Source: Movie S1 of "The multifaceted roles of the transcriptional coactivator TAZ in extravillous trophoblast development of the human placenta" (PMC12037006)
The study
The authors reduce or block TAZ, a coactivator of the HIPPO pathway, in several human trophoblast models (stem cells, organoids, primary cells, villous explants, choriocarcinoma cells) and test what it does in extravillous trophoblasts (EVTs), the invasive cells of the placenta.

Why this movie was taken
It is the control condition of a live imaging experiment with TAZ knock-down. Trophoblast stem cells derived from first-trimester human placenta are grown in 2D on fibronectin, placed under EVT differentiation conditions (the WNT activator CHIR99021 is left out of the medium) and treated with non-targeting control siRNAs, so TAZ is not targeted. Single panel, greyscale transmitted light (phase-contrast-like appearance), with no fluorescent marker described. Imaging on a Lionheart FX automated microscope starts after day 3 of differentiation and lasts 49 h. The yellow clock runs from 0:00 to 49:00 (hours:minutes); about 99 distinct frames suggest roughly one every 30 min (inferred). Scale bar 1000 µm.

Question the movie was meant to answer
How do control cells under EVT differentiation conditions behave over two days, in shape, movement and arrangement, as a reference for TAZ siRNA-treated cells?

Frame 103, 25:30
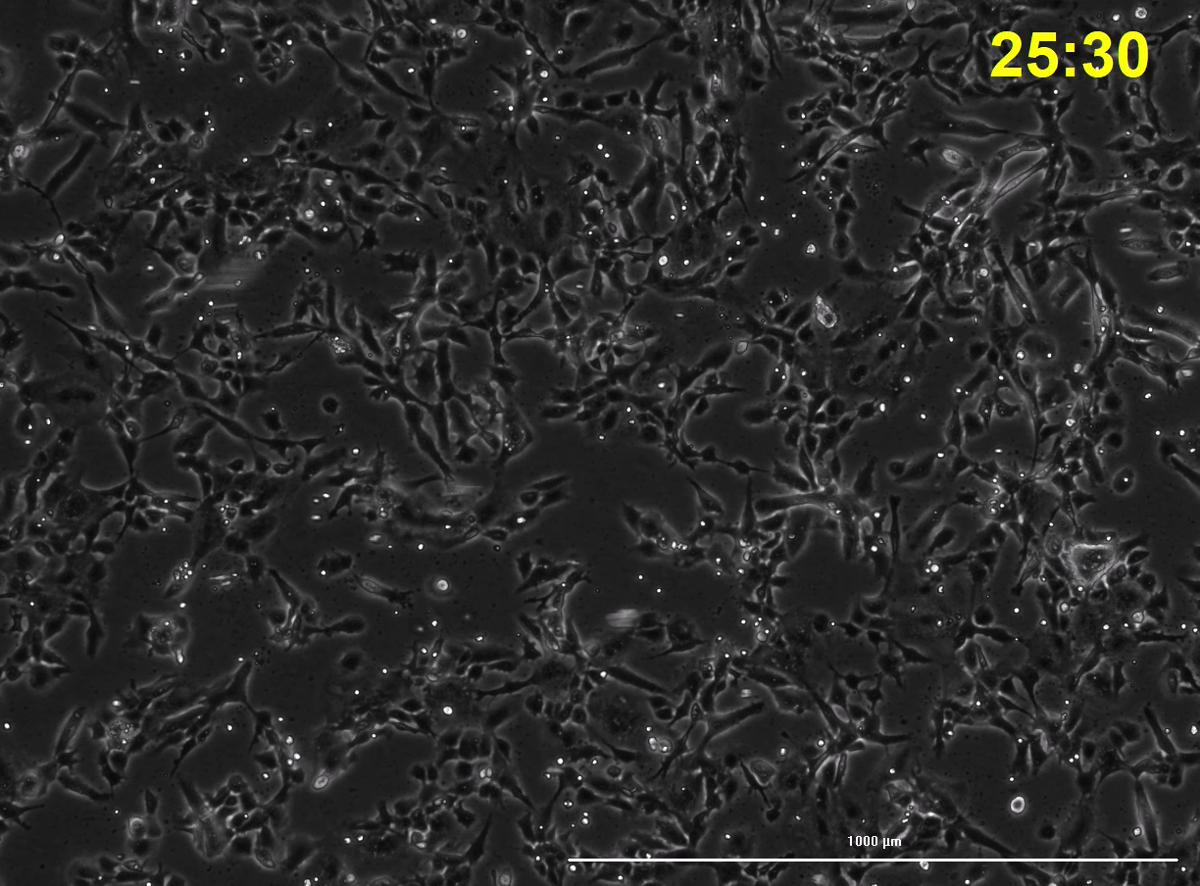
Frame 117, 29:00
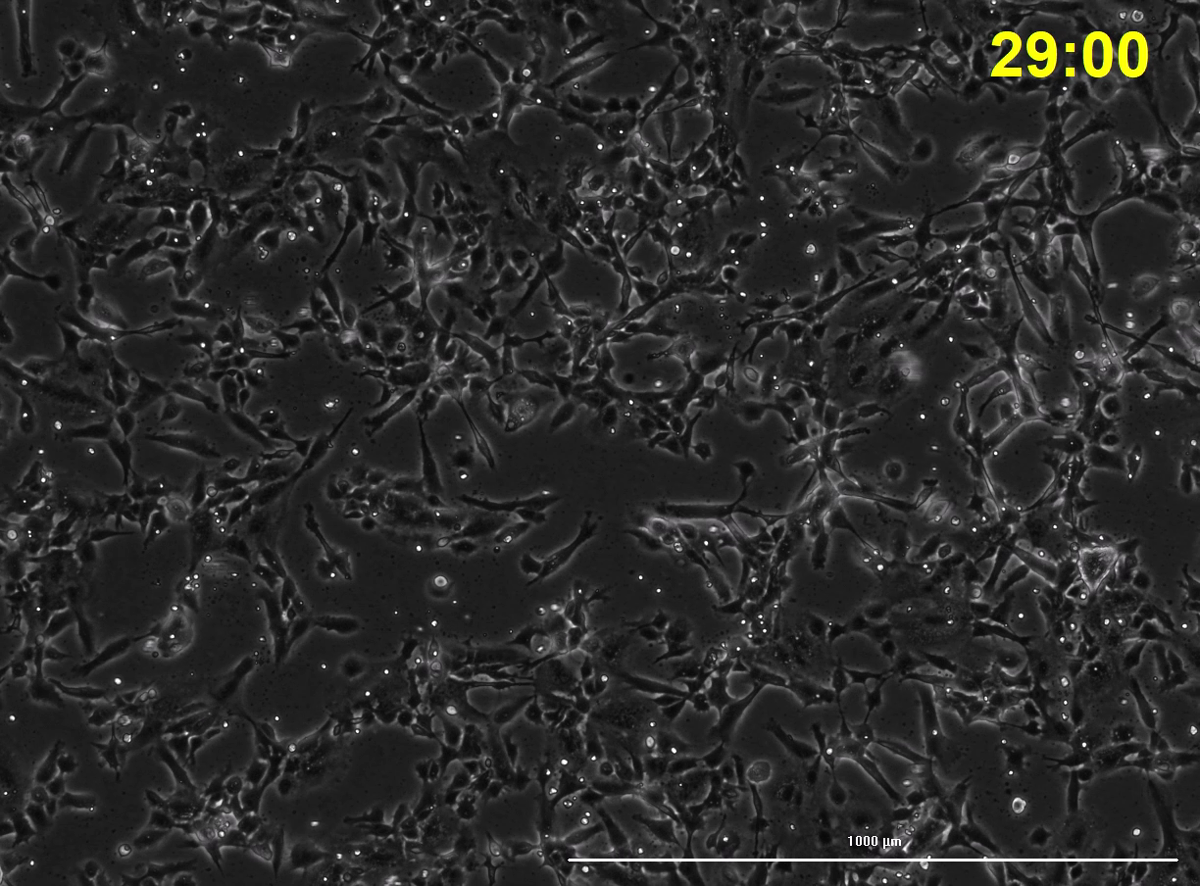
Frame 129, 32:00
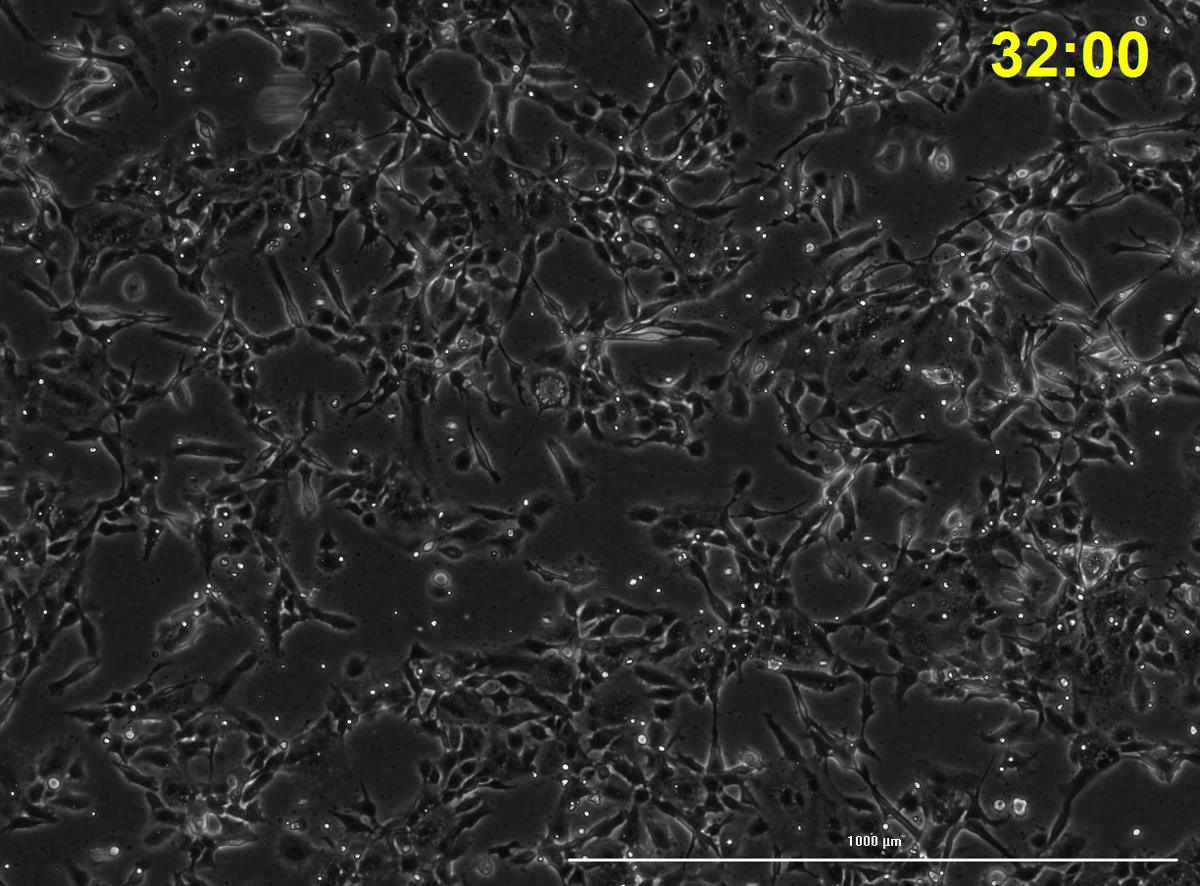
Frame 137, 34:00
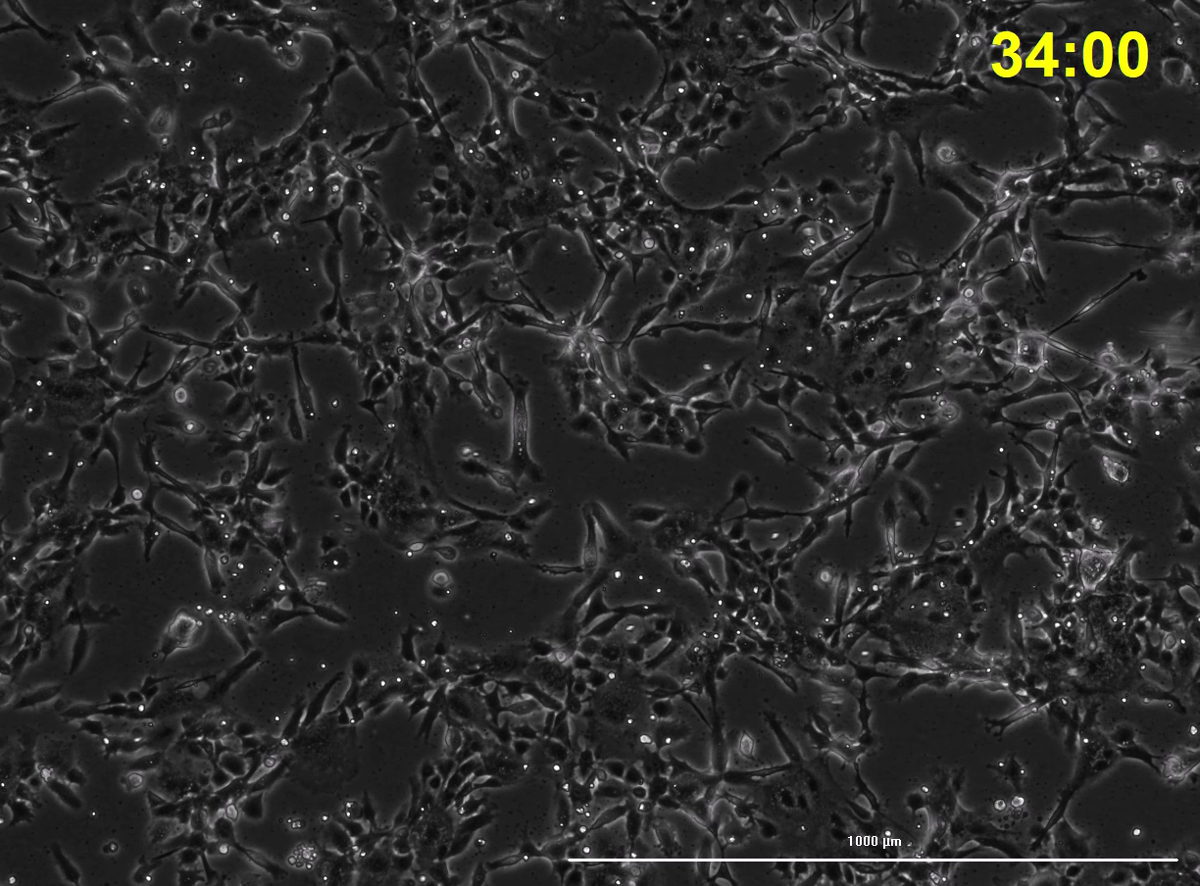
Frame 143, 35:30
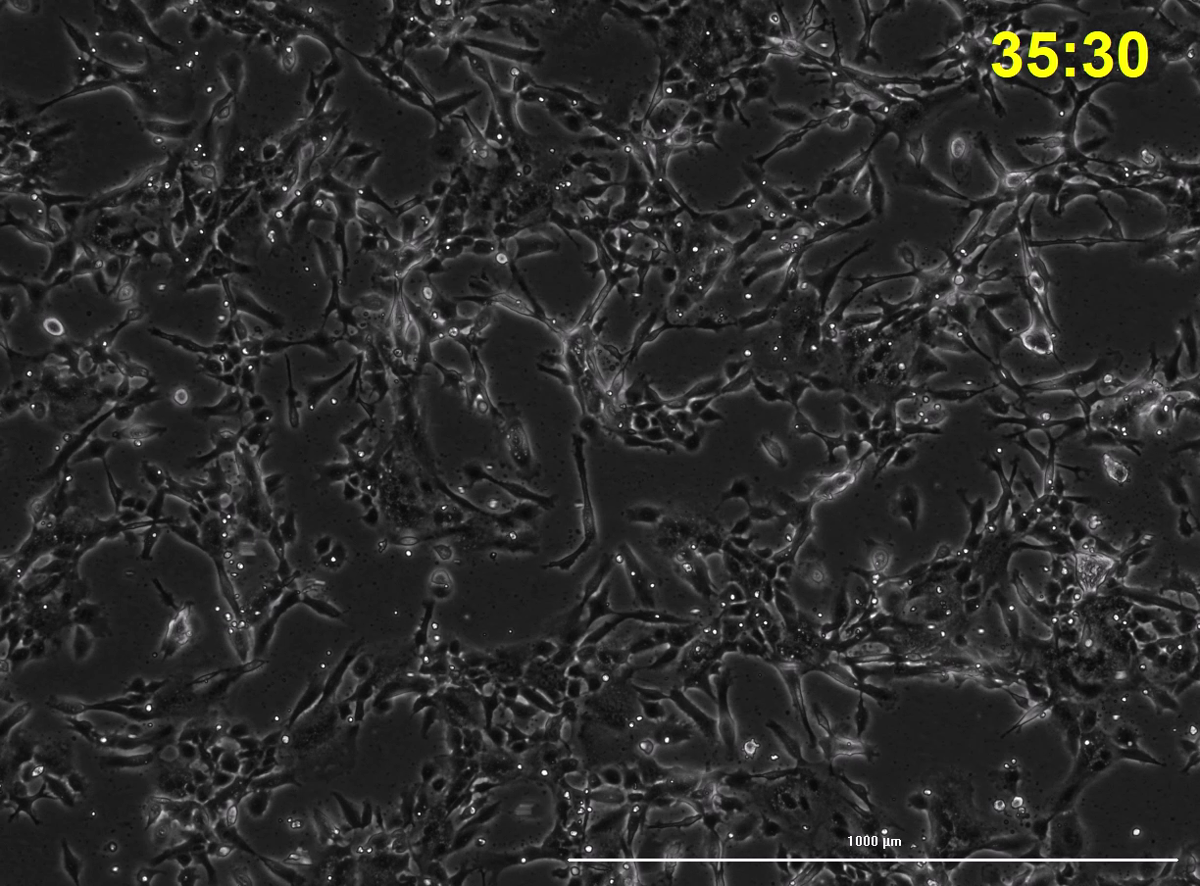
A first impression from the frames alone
Elongation and network opening are separate phases: cells are spindle-shaped by about 25:30, but gaps open and motion rises mainly after about 36:00. Seen: elongation is similar across the field by about 25:30, yet bare spaces stay small and irregular until the mid-thirties. They then merge into wide, rounded clearings framed by thick strands and nodes (39:00, 45:00, 49:00). My summary measured local motion rising from about 4-5 to nearly 9 µm/h, with bare area growing mostly after about 36:00. Inference: becoming spindle-shaped may not be enough to open the layer. A later step, such as a rise in contractility or a fall in matrix grip relative to cohesion, may be needed. The rounding and merging of holes resembles active dewetting of a cohesive contractile layer, or the cords cells form in network assays. One-field comparison suggests TAZ siRNA cells elongate but do not open, so TAZ may matter more for this second step. Cell loss could also widen gaps.

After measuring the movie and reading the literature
Placental cells elongate first, then clearings slowly widen
In one control movie of differentiating placental stem cells, elongation was half complete before clearings were in the field as a whole and in 4 of 6 parts of it, but the two changes overlap, speed rises gradually from about 20 h, and what drives the clearings is untested.

Two tests that this claim needs could not be done: a second control well does not exist among the movies, and cell counting failed because halos and piled cells hide one another. One test came out against clean phases: the lag, resampled over six sectors, includes zero.

The first reader proposed that control trophoblasts become spindle-shaped first and that a separate later step opens the layer. I measured shape, bare space and motion through Movie S1 and its TAZ siRNA partner.

The order is partly right. Across the field, cell aspect ratio reaches half its rise at 22 h and about two thirds by 25 h. Total bare area is flat from 24 to 36 h (0.25), then climbs to 0.33, whichever threshold is used. Elongation leads in 4 of 6 sectors; clearings lead in the other 2. The changes overlap. Rounded clearings begin to grow at about 12 h and have made over half their gain by 36 h, texture coherence is only half complete at 25 h, and speed rises smoothly from about 20 h, two thirds of the way by 36 h. A fair summary is that small gaps merge into fewer, larger ones without net gain while cells elongate and accelerate, followed by late net gain.

The mechanical reading is not supported, though not excluded. Neighbouring motion loses nearly all coordination within about 80-120 µm, and gained and refilled bare area nearly cancel every half hour. Crops show single spindle cells crossing clearings and bright nodes thickening. Against this, coordination rises somewhat late, and my edge test could miss the slow drift near 1 µm/h that would suffice. Fig. S4F draws the ROCK inhibitor Y-27632 through the imaging window, which counts against a simple ROCK-driven step and weakens the proposed ROCK test. Loss of drug activity is a possible confound, inferred from term cytotrophoblasts that aggregate without it.

In these two fields, clearings are equal until about 24 h, then widen in control and refill after TAZ siRNA. TAZ-depleted cells also elongate less and never speed up, so the contrast is not specific to a second step. The authors already report lower motility and fusion. The primary EVT control shows late clumping but no net opening.

The paper states spindle shape and migration, pools tracking over 48 h and shows day 5 clearings, but does not time them. Holes and clusters in cell cultures are known. I judge this an ordinary differentiation time course with a modest, unreplicated lag.

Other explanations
1. Active dewetting after a rise in contractility (about 0.15). For: round clearings, arc-shaped edges, taut-looking strands; large-gap circularity rises from about 0.15 to 0.25; late rise in correlation. Against, weakly: no consistent outward motion of cells at clearing edges at 11 sampled times (-1.35 to +1.10 µm/h, standard error 0.45-0.77). The test lacks power: the needed drift is only about 1 µm/h, and synthetic shifts of 2.0 and 6.6 µm/h were read as 0.47 and 4.1. The layer was never confluent, 20-23% bare from the start. Fig. S4F draws the ROCK inhibitor Y-27632 through the imaging window, so a simple ROCK-driven step and the proposed timed ROCK test need rethinking.

2. ROCK-inhibitor or nutrient depletion in unchanged medium (about 0.1). For: the drug is drawn throughout, and term cytotrophoblasts without it were aggregated and shrunken while treated cells were near confluent (PMC5438149). Against: no evidence of drug decay or medium timing here; S2, drawn with the same medium, refills.

3. Cell loss as main cause (about 0.15), likely a contributor. For: small round bright spots rise from 113 at 0 h to 211 at 24 h; late rounding cells are visible; dark-body detections fall. Against: the spots are flat from 24 h on, when bare area grows (211, 208, 219, 195). Untested, because counting failed.

4. TAZ acts mainly on a second opening step. For: clearings are 0.12-0.13 in both movies at 24 h, then 0.25 in control and 0.07 in TAZ siRNA at 48 h. Against: TAZ-depleted cells also elongate less (aspect ratio 1.72 vs 1.94; fraction above 2.5 is 0.20 vs 0.35) and do not speed up (about 6 vs 16 µm/h late). Lower motility, spreading and fusion could suffice. One field each, so not a test.

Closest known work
Nearest opened: PMC12037006 (the source paper; same movie). It reports spindle shape, high motility and the TAZ contrast and shows endpoint clearings. Left as new: only the timing, that is area-neutral coarsening of gaps at about 24-36 h before net gain, and equal clearings with and without TAZ siRNA until about 24 h; one field each.
PMC10008632 (opened): smooth muscle cells on fibronectin open holes and form clusters through contractility-driven fracture and dewetting. Same: holes and clusters from a flat culture. Differs: muscle cells, confluent or denser, holes advancing in 5-10 min steps.
PMC5438149 (opened): term cytotrophoblasts aggregate and shrink without Y-27632 and form a near-confluent layer with it. Same: trophoblast layer cover depends on the drug. Differs: term cells, no EVT differentiation, no clearing time course.
PMC12586484 (opened): control TSC-derived EVTs become elongated and protrusive over 8 days in medium that also contains Y27632. Same: elongation. Differs: Matrigel protocol, no gap timing.
PMC10807102 (abstract only): activin A and fibronectin promote trophoblast migration and an endothelial-like phenotype.

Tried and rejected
An optical-flow run gave no output and was replaced by block matching. A first dark-body segmentation marked faint specks inside clearings as cells and was redone with background-referenced thresholds and gaps excluded. Dark-body count was rejected as a cell count; it also means late aspect ratios rest on few bodies (108 at 48 h). Hole circularity rises mostly by 30-36 h; it is noisy and does not identify a mechanism. The outward-edge test is underpowered. Contrast-normalised frame difference rises from 0.41 at 18 h to 0.52 at 36 h and 0.53 at 42 h, then 0.50 at 47 h, which also speaks against a motion rise mainly after 36 h. S3 gap analysis has uneven light and a small field, so its negative is weak. S4 was only viewed.

